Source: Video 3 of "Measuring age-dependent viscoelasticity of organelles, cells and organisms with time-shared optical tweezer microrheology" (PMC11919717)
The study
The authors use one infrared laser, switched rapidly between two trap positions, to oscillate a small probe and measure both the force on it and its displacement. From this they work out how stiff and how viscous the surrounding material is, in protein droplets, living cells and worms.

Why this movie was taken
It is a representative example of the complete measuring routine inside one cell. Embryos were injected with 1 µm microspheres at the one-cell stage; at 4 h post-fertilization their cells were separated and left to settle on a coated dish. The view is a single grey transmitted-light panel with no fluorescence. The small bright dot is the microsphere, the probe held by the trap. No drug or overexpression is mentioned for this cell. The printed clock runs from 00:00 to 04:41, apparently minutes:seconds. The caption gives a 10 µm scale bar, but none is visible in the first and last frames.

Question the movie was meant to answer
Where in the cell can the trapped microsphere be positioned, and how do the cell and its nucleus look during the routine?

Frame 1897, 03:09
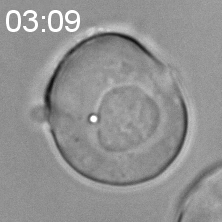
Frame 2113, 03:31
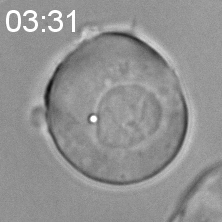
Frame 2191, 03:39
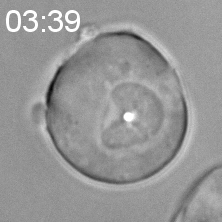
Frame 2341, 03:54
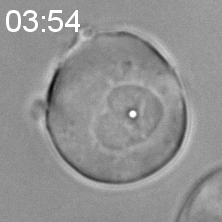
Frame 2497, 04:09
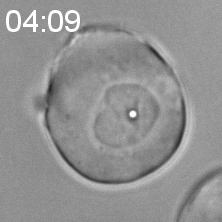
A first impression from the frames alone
The nucleus resists, then yields abruptly, and the bead leaves its own cleft behind. Seen (frame-by-frame notes; the sheets show before and after): the bead stalls in a deep cleft, creeps about 1 µm in about 2 s, then jumps about 5 µm within about 1 s and cones the far side. At 03:45 and 03:53 mottled, chromatin-like material lies between cleft tip and bead, so envelope and probe have separated. No burst, collapse or obvious loss of nuclear area follows by 04:41. Known: envelopes can rupture and reseal, and related cells in this study accept beads into the nucleus. Inference: delayed yielding of lamina or envelope under sustained load, followed by resealing or by pinching off of a membrane-wrapped bead. The stall before yielding could measure time-dependent envelope failure, which a routine aimed at linear viscoelasticity does not report. A membrane-coated bead would also bias later 'nucleoplasm' measurements.

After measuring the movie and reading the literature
Bead breaks into the nucleus after a delay
A laser-held bead dents a zebrafish cell nucleus, creeps inward and then suddenly shoots across it; the paper already plots and explains this deliberate insertion step, and whether the bead carries a thin membrane coat afterwards remains untested in this cell.

What cannot be tested comes first: this cell has no force record, z-stack or envelope marker. Rupture and closure are inferred; creep, jump, far-side cone, return and notch are seen.

The sequence is real. The bead is driven into a cleft, covers about 11 px (2 µm on a borrowed scale) in two slowing seconds, then 34 px (about 6 µm) in one second, drawing the far side into a cone. It returns about 5 µm in 1.5 s and is held mid-nucleus, with the notch left behind. The notch mostly levels in about 30 s and the final outline area is within 1% of the start.

It repeats in 2 of 2 opened insertion movies. In Video 4 the bead sits in a Lap2β-lined cleft, crosses to the far rim in two frames, and returns. In Video 5 the nucleus is cleft and then coned.

The explanation is the protocol. Methods hold 100-150 pN until entry, and Extended Data Fig. 7 plots creep, 'NE break' and 'bead inside', with successes and failures in three conditions. The reader's claim that the routine does not report time-dependent yielding is wrong. Fig. S25 and Supplementary Text 3.2 address leakage, rheology and viability.

Two measurements complicate the simple story. In Video 5 the bead coned the far side, returned to its exact start, pulled a GFP-filled tent outward, and was pushed in again about 10 s later; the paper's 'before insertion' picture appears to match the second push. Far-side contact therefore does not by itself prove lasting entry. And in Video 4 the bead's green signal is about 4,800 in cytoplasm, 6,100-6,900 in the cleft and about 5,100 inside, while rim fading is modest. This disfavours a full retained coat in one cell but leaves a thin one possible. No GFP step was seen, which fits both fast sealing and wrapping.

The return from the far side could be recoil or trap drag; the trap's return in Extended Data Fig. 7c and Video 5's start position favour drag.

What is left is small. A notch outlasts entry in 2 of 3 cells and closes within two frames in the third; Fig. S25b already shows a notch at 3 s. The nearest paper opened besides the source is PMC8928808, on curvature-driven nuclear rupture. Verdict: observation confirmed, event and main explanation already in the source paper, low interest.

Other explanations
1) Membrane-wrapped bead pinched off inside: about 12%. Tested in 1 cell (Video 4). Green signal in a 6 px circle is 4517-5082 in cytoplasm, 6119-6887 in the cleft (frames 9-12) and 4650-5508 inside (frames 23-32). Rim Lap2β fades only from about 24 to 20 units, so fading does not explain loss of the whole cleft excess. But the level inside is a few percent above cytoplasm, the cleft value includes cleft walls, and bead fluorescence dominates. A thin or partial coat is not excluded. Absence of GFP leakage fits this rival as well as fast resealing.

2) Thin continuous invagination, or bead above or below the nucleus: about 8%. No z-information in the main movie. Video 5's outward tent and Video 4's bead separate from the rim in one confocal plane speak against it, but in other cells. Video 5's return and second push keep it alive for the far-side-cone phase.

3) Only a commanded trap move: cannot be tested without the laser record. The protocol commands force, and trap position follows.

4) Entry along a pre-existing intranuclear fold: both nuclei have folds, but the straight bead path does not follow them. Weak.

5) Return from the far side as elastic recoil or tether: cannot be separated from trap drag. Extended Data Fig. 7c shows the trap returning to start, and Video 5's bead goes to its exact start position. Nucleus drift past the held bead argues against a rigid tether.

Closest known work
PMC11919717 (source paper, opened): the same protocol and event, with force trace, creep fit and break point. Left as new: only the duration of the notch and the untested coat; a notch 3 s after insertion is already visible in Fig. S25b.
PMC8928808 (opened, passages only): cites earlier work that high-curvature AFM tips rupture nuclei in intact cells, and studies curvature-driven lamin-B dilution. Same kind of local failure; different method and cells, no bead inserted.
From search abstracts only: PMC13618999 (review of rupture and resealing), PMC8657813 (ESCRT and BROX repair), PMC4490570 (tweezers on isolated nuclei, chromatin tethering).
Searches: checks. Open-access titles and abstracts only.

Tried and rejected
Repeated frames: no duplicates by frame differences; the largest mostly coincide with laser switching and bead motion. Locating the laser during the return by its glow: no separate spot, although the method shows the glow on a trapped bead. Lap2β coat, with the cleft as positive case and rim signal as fading check: not clearly retained, not excluded. GFP leakage in Video 5: no step frame by frame, but mild dilution in cytosol could be missed. Path along a fold: not supported. Automatic bead finder in Video 5 picks nuclear texture when the bead is dim, so positions are used only where the picture agrees. Nuclear contour across the open cleft: unreliable.

